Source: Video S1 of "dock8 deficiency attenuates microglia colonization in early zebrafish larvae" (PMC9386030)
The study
The authors use CRISPR/Cas9 to make zebrafish mutants of dock8, which encodes a guanine nucleotide exchange factor for the small GTPase Cdc42, and study macrophages and microglia (the brain's resident macrophages) in living larvae.

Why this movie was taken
It is a test of basic macrophage behaviour outside the brain. Left panel, a sibling; right panel, a dock8 -15,+5bp mutant. Both carry an mpeg1:DsRed transgene, which labels macrophages red. Anaesthetised larvae were mounted in low-melting agarose and filmed by confocal microscopy at 28.5 °C from 3 days post-fertilization, as z-stacks (3 µm steps) every 2-3 min. Printed clocks run from 0:00:00 to about 4:30:54 (h:min:s). The white dashed oval marks the yolk sac. Coloured lines are cell tracks, each the path of one macrophage; the paper gives no meaning for the line colours. The scale bar is 100 µm in the matching figure; its length is not printed in the movie.

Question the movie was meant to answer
How do macrophages on the yolk sac move over about four hours in the sibling and in the dock8 mutant?

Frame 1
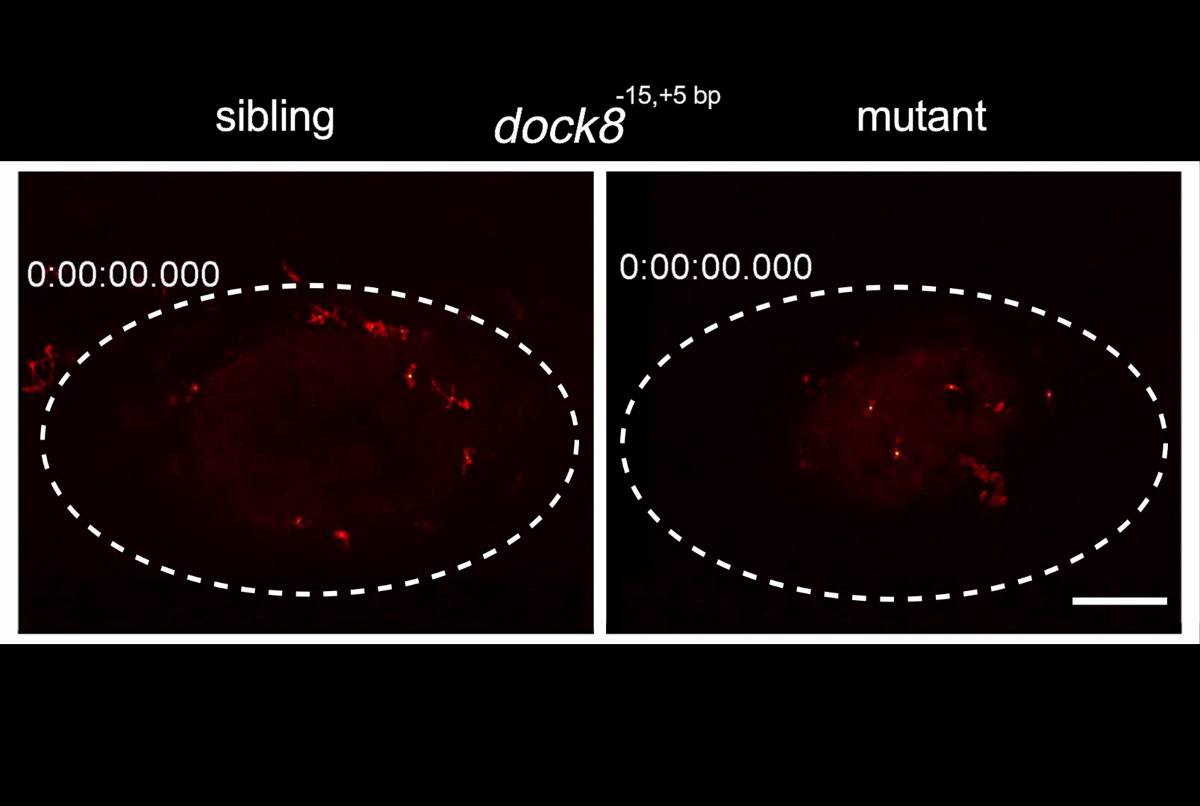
Macrophages patrol the surface of the larval yolk sac, each cell switched on for mpeg1 and therefore filled with DsRed. In zebrafish, the first macrophages arise from early myeloid precursors and spread over the yolk before many enter tissues, including the brain, where they become microglia. They crawl in the thin space between the yolk's outer syncytial layer and the skin, extending actin-driven protrusions, gripping, and pulling the cell body forward. Cdc42 helps choose where the leading edge forms, and Dock8 activates Cdc42 by loading it with GTP. In mammals, leukocytes lacking DOCK8 can lose coordination when squeezing through confined tissue, so the mutant asks whether macrophages need Dock8 simply to crawl over this open surface.

At time zero there are no paths to compare, only shapes. Sibling macrophages lie mostly around the flanks of the yolk; some have several branched processes, consistent with probing their surroundings, while others are compact. The mutant also has macrophages on its yolk, several small and compact and at least one stretch of signal extended and irregular, possibly more than one cell. So loss of Dock8 has not kept macrophages off the yolk. The differing number and placement could reflect mounting or individual variation, and one still frame cannot show motility.

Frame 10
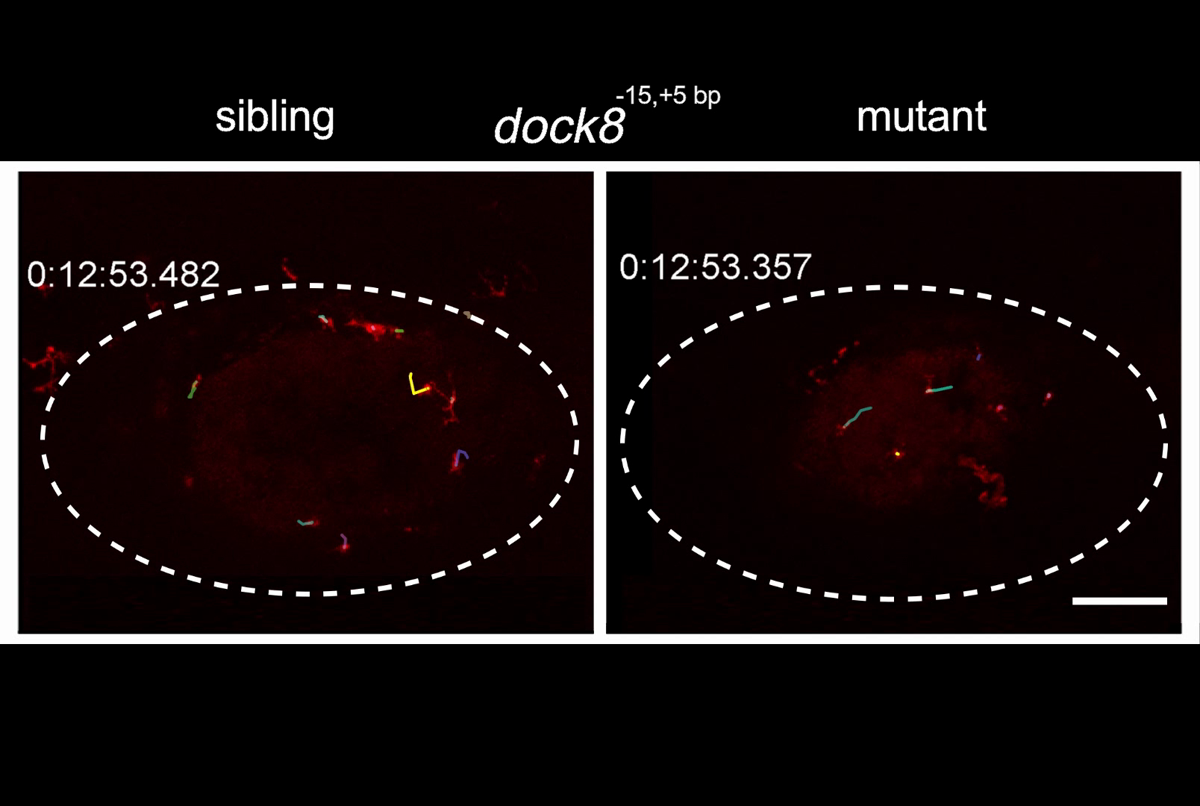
Macrophages of both genotypes are already crawling, so loss of Dock8 has not abolished movement over the yolk. In the mutant, one cell advances fairly steadily toward the flank, roughly 35 µm in 13 minutes if the bar is 100 µm. Another covers about 25 µm, most of it in the first six minutes, then nearly stops. A compact central cell stays put, and the extended patch of signal keeps both its place and its outline, unlike the crawling cells.

Sibling cells are just as uneven. One upper-flank macrophage lingers, moves, then turns sharply toward a branched neighbour, which meanwhile redirects its processes with little net movement of its body. Another cell on the same flank edges about 12 µm one way, then swings round by more than a right angle and goes about 18 µm. Such changes fit a leading edge collapsing and actin assembly restarting elsewhere, though actin is not visible here. Probably other Cdc42 activators, or Rac-driven protrusion, can support crawling without Dock8. A few short tracks cannot yet show whether speed or persistence differs.

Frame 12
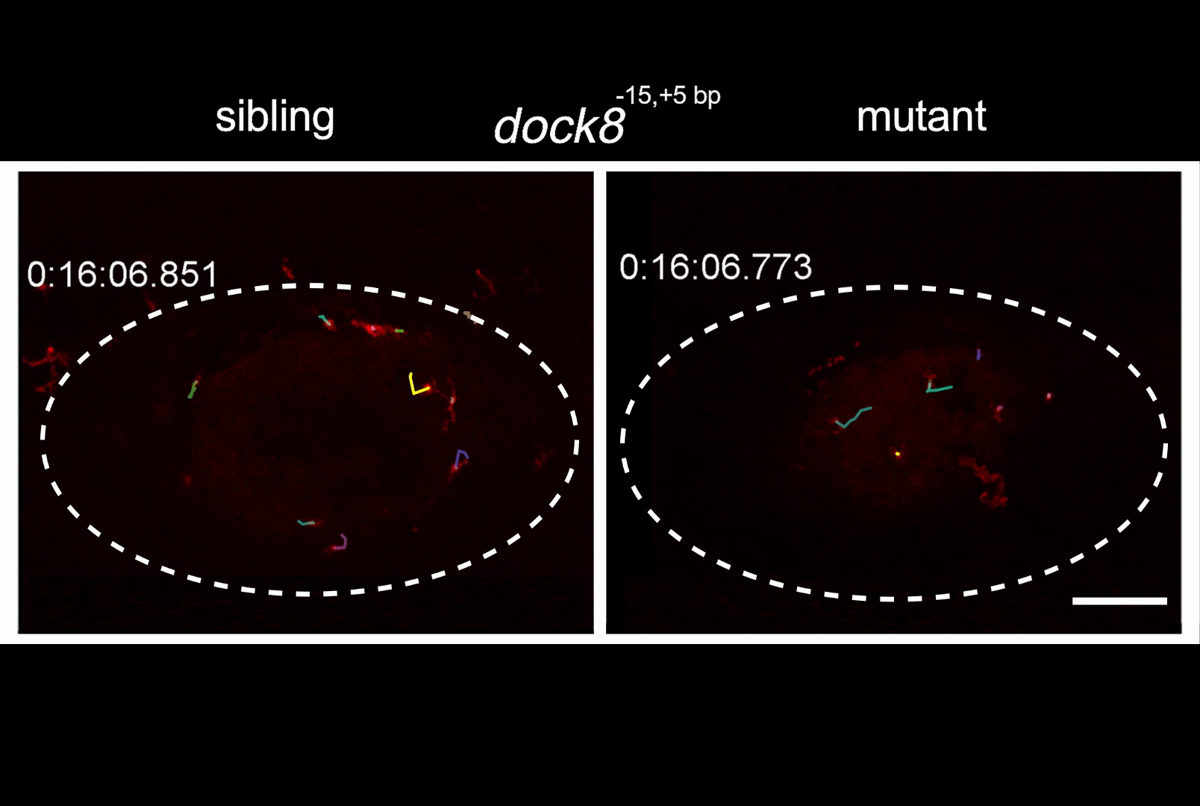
Macrophages of both genotypes are changing direction, so mutant cells can still build a new front without Dock8. The mutant cell that had nearly stopped shows how: it already had a thin process reaching sideways from its stalled body, and the body has now moved about 10 µm that way, almost at right angles to its earlier path. Its pause was therefore probably repolarization, with one protrusion gaining adhesion and actin assembly while the old front lost them. The mutant cell heading toward the flank also turns sharply, covering a similar distance, so its earlier steadiness was short-lived. The compact central cell still stays put.

In the sibling, a macrophage on the lower flank stretches out and curves onto a new heading, while several others barely move. Stop, probe and turn is thus seen in both larvae, though one interval cannot exclude a subtler difference in speed or persistence.

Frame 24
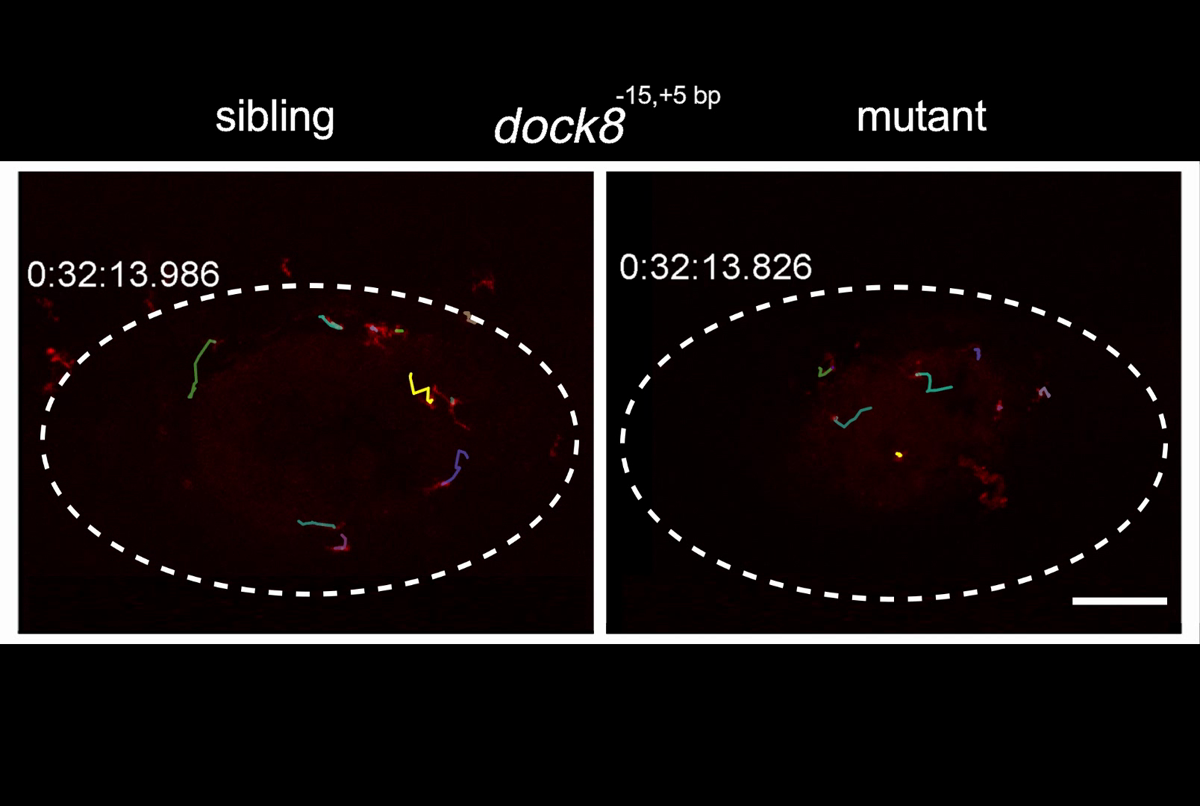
Macrophages in both larvae keep alternating runs and rests, and over this interval the longest run belongs to the sibling. Its flank cell advances about 45 µm (if the bar is 100 µm), in two bursts of about 20 µm within single 3-minute steps, separated by a near-stop, then bends sideways. Another sibling macrophage first extends a long process along the flank and only then shifts its body about 20 µm after it, as expected when a protrusion anchors before the rear is pulled in. The large upper-flank macrophage instead draws in its elongated shape with little travel.

In the mutant, the cell that had repolarized turns again and ends about 20 µm away, so Dock8 is still not essential for repeated re-steering. The cell that had been heading toward the flank has now stalled, and others make only short, angular moves. Fewer long runs could hint at weaker persistence, but sibling cells stall too, so chance remains likely with so few cells.

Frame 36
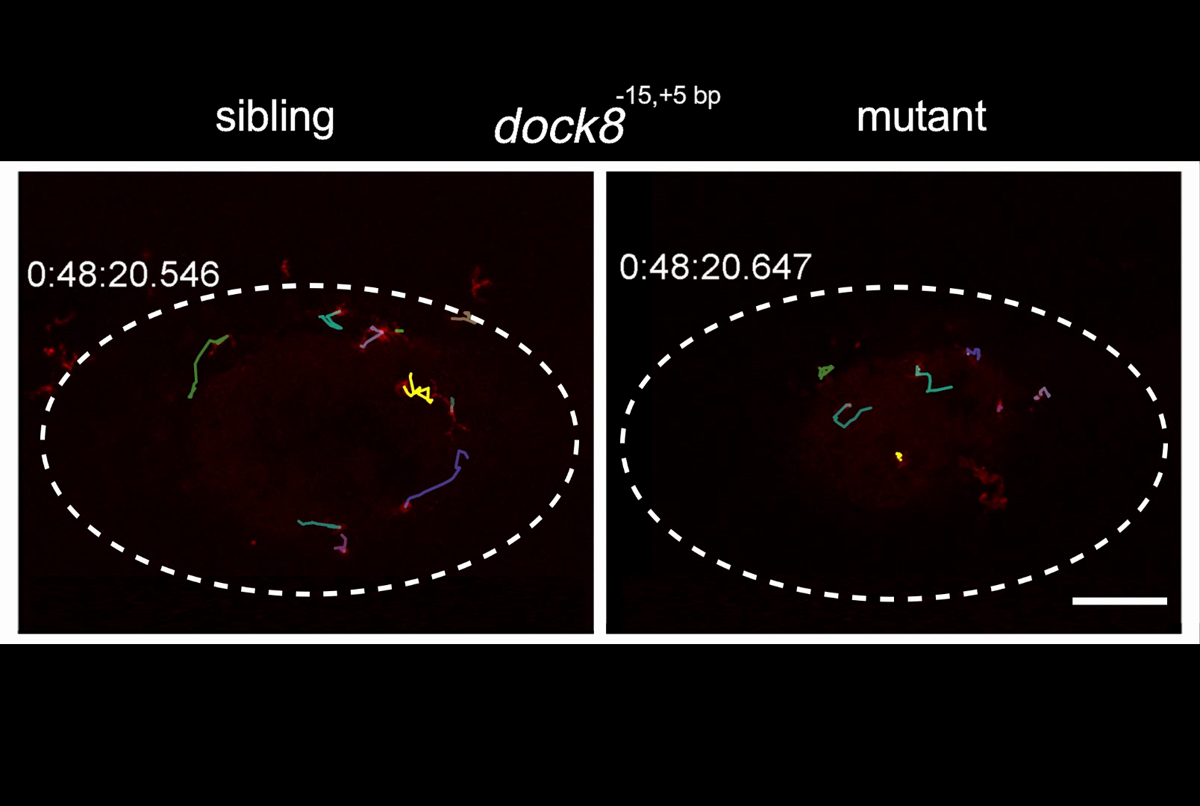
Macrophages on the yolk trade roles, with runners coming to rest and resting cells setting off. In the sibling, the cell that had sent a long process along the flank before moving its body now keeps going the same way, about 45 µm if the bar is 100 µm. It covers roughly half in one 3-minute step, then pauses, advances again and slows, so its front probably stayed polarized through the pause. The earlier long-distance runner steps about 15 µm onward but then comes most of the way back, so that front did not hold. A neighbouring macrophage doubles back within a small area, so neither genotype moves uniformly.

In the mutant, the cell that had stalled near the flank starts again, curling back about 20 µm into a U-shaped path before resting. Its stall was therefore temporary, and it rebuilt a working front without Dock8. Its twice-repolarized neighbour turns once more, steps about 10 µm and then stops, and the other tracked mutant cells mostly make small, local moves. The sibling again has the longest run, which keeps weaker mutant persistence possible, but so few cells cannot settle it.

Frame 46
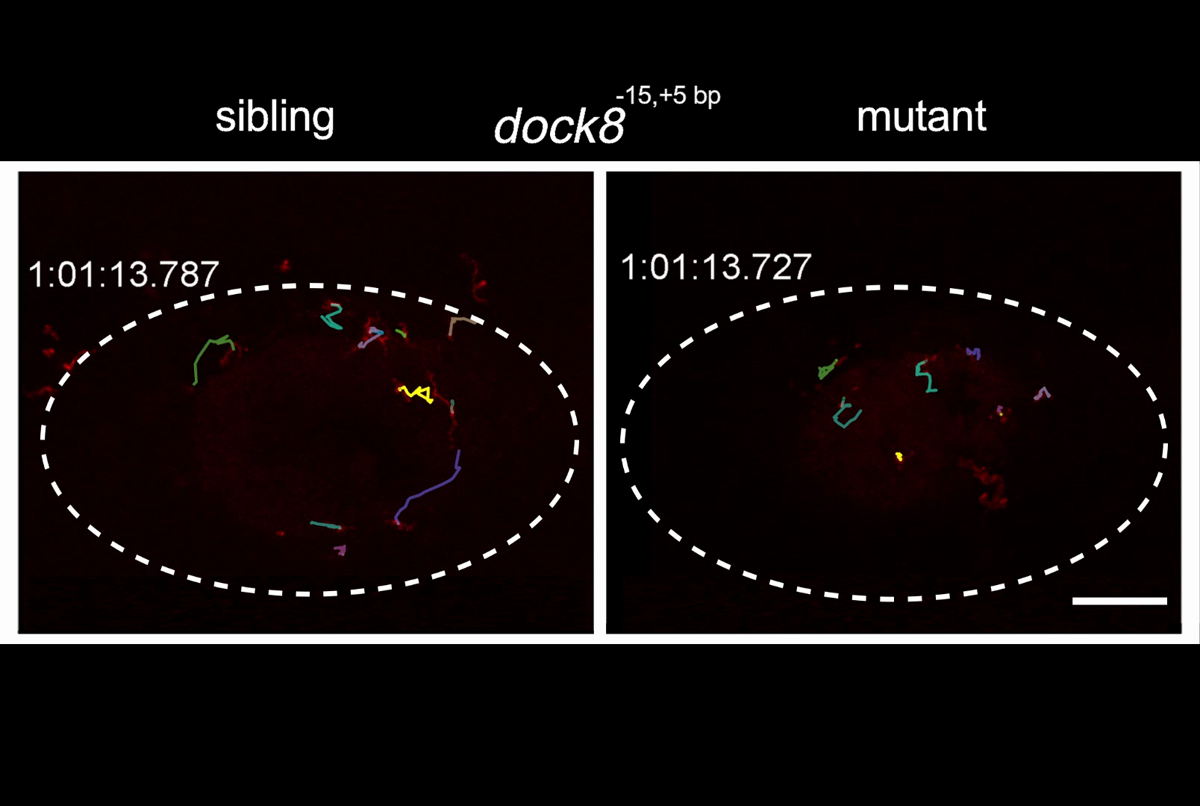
Macrophages in both larvae spend most of this interval nearly still and probing, then several step off near its end. In the mutant, the cell that had rested after its U-turn starts again, moving about 10 µm at an angle to its last heading, if the bar is 100 µm. A neighbour that had circled within a few micrometres breaks out, its body now elongated along the new direction. The central mutant cell remains parked, although it carries DsRed like the others. Dock8-deficient macrophages can therefore still restart after a long pause, probably when one protrusion finally outcompetes the others for actin assembly and adhesion.

In the sibling, the recent long-distance runner slows, then advances about 20 µm in all while veering; an outer-flank cell turns sharply in the last few minutes. With runs now short in both, the evidence for weaker mutant persistence does not grow. The trails have begun losing their oldest segments, so a shorter line does not mean a cell retreated.

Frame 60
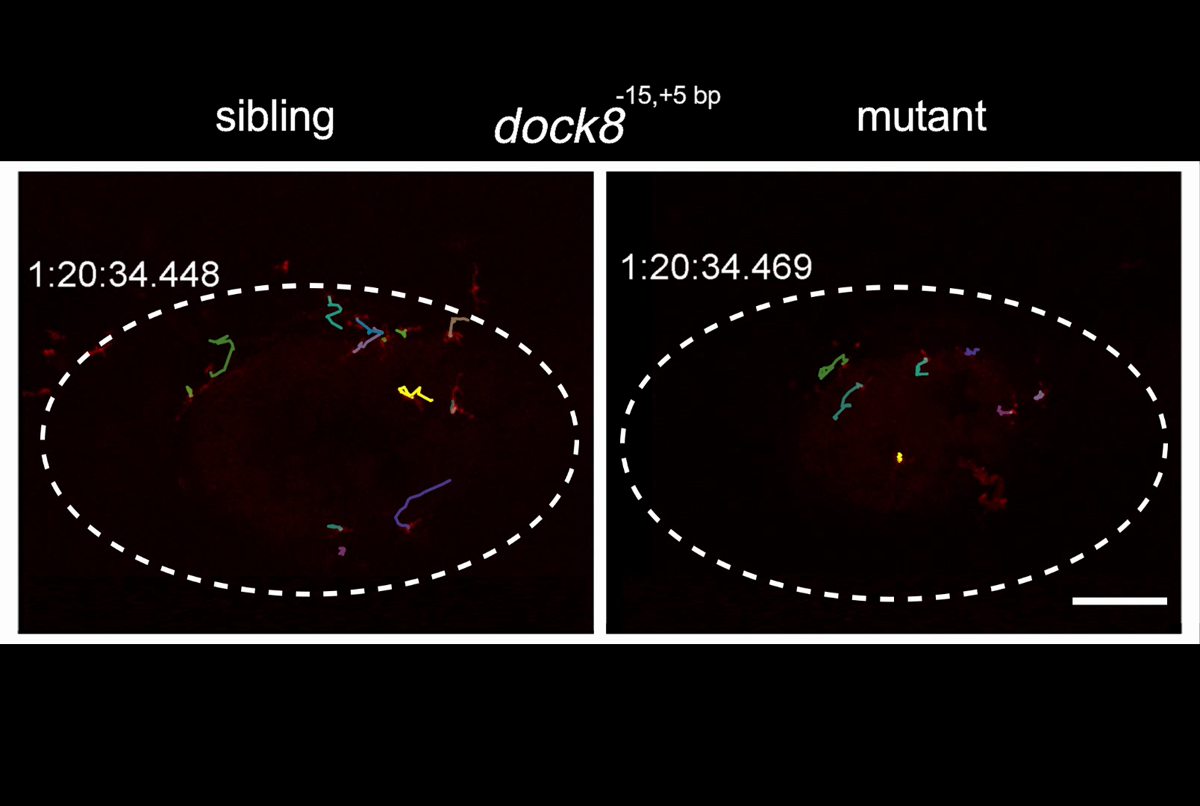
Macrophages on both yolks move in short bursts, and the most active sibling cell now doubles back. The upper-flank sibling macrophage curls round almost parallel to its outward path, covering about 35 µm if the bar is 100 µm. Most of that falls in one roughly 3-minute step. It then slows but keeps DsRed reaching along the yolk edge, probably a forward process while its body lags. A small DsRed-positive object ahead brightens and gains its own track. It was already faintly there, well clear of the runner, when the interval began, and it sends out a thin process of its own, so it is probably another macrophage. The previous long-distance runner has nearly stopped.

In the mutant, the cell that restarted after its U-turn advances about 20 µm, mostly in the first six minutes, then settles. Near the end, another mutant cell steps sideways about 15 µm, while the central cell stays parked. Burst-and-rest crawling thus persists without Dock8. The sibling still has the longest run, but by a modest margin in very few cells.

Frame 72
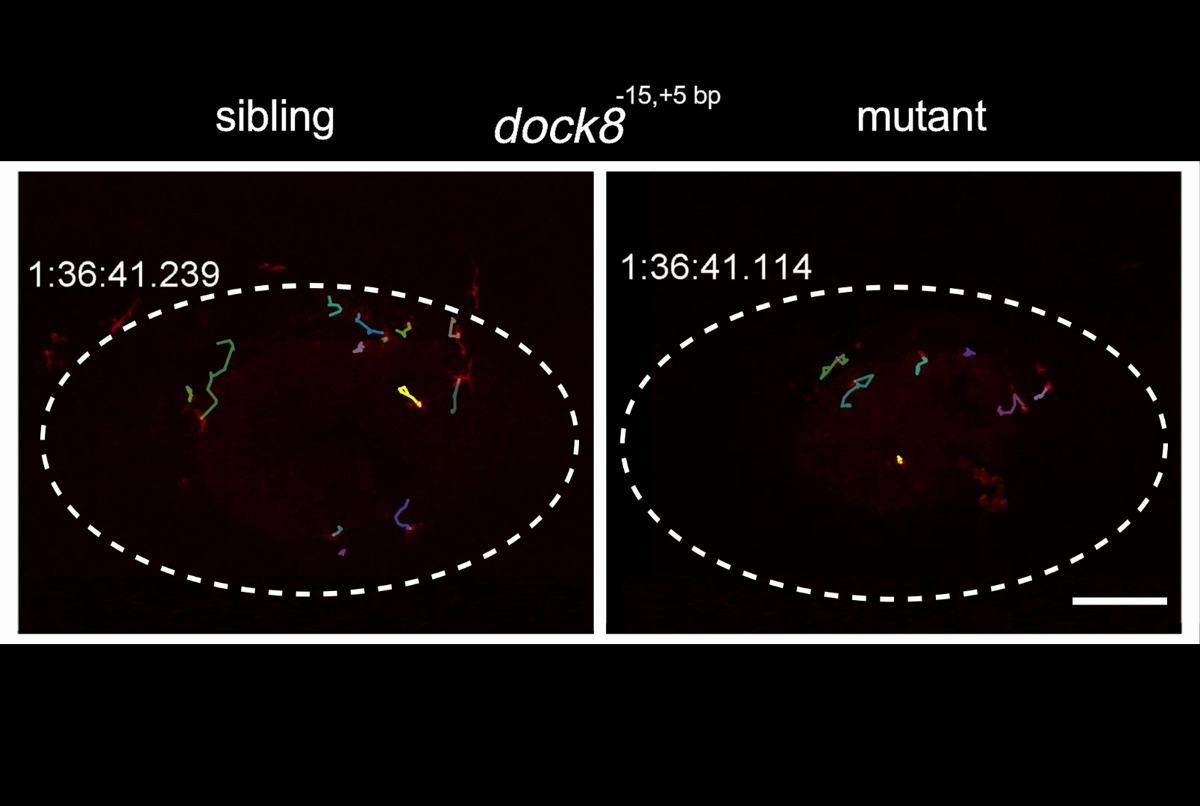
Macrophages in both larvae keep switching between rest and short runs, but the main runs now end differently. In the sibling, the cell that had doubled back along the upper flank pulls its body onward, ending about 50 µm away after several steps (if the bar is 100 µm). This fits its forward process having held. It passes beside the small object ahead, whose track stays separate, as expected for another macrophage. On the opposite flank, a branched sibling cell crawls about 30 µm toward a neighbour.

In the mutant, the previous runner rests, advances about 15 µm, then returns almost the same distance. A right-flank cell goes out about 20 µm, then turns sharply and covers nearly as much on a slanting course, ending some 15 µm from where it began; DsRed had reached that way before the body turned. Without Dock8 they still move and reverse, but a new front may be less stable. Sibling cells reverse too, so this only modestly revives the possibility of weaker persistence. The central mutant cell remains parked.

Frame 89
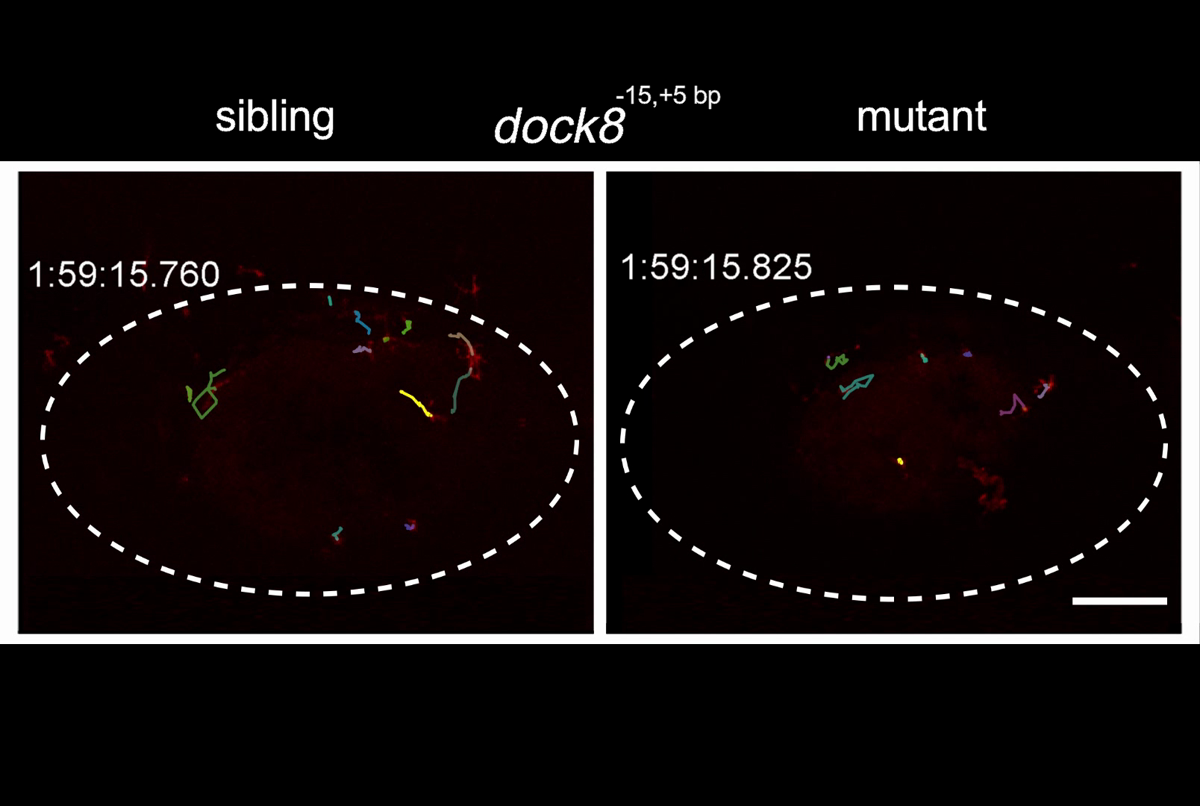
Sibling macrophages now make the longest moves, while most mutant cells reposition only locally. One sibling flank macrophage turns sharply twice, closing a small loop about 20 µm on a side (if the bar is 100 µm), then stretches back along ground it had just covered. Long sibling travel is therefore not always persistent, so path length alone is a poor measure of directional control. On the opposite flank, the branched sibling cell creeps on, while its neighbour, after a long pause, covers roughly 25-30 µm toward it. Their DsRed signals now crowd together; they are probably touching, but membranes cannot be resolved and attraction is only a guess.

In the mutant, the cell that had doubled back continues that way about 10-15 µm before settling, so its reversal produced a working front rather than a brief collapse. Its neighbour makes a small hook, and others barely move. Dock8-deficient cells still re-steer, but their quieter behaviour here keeps a modest motility difference possible.

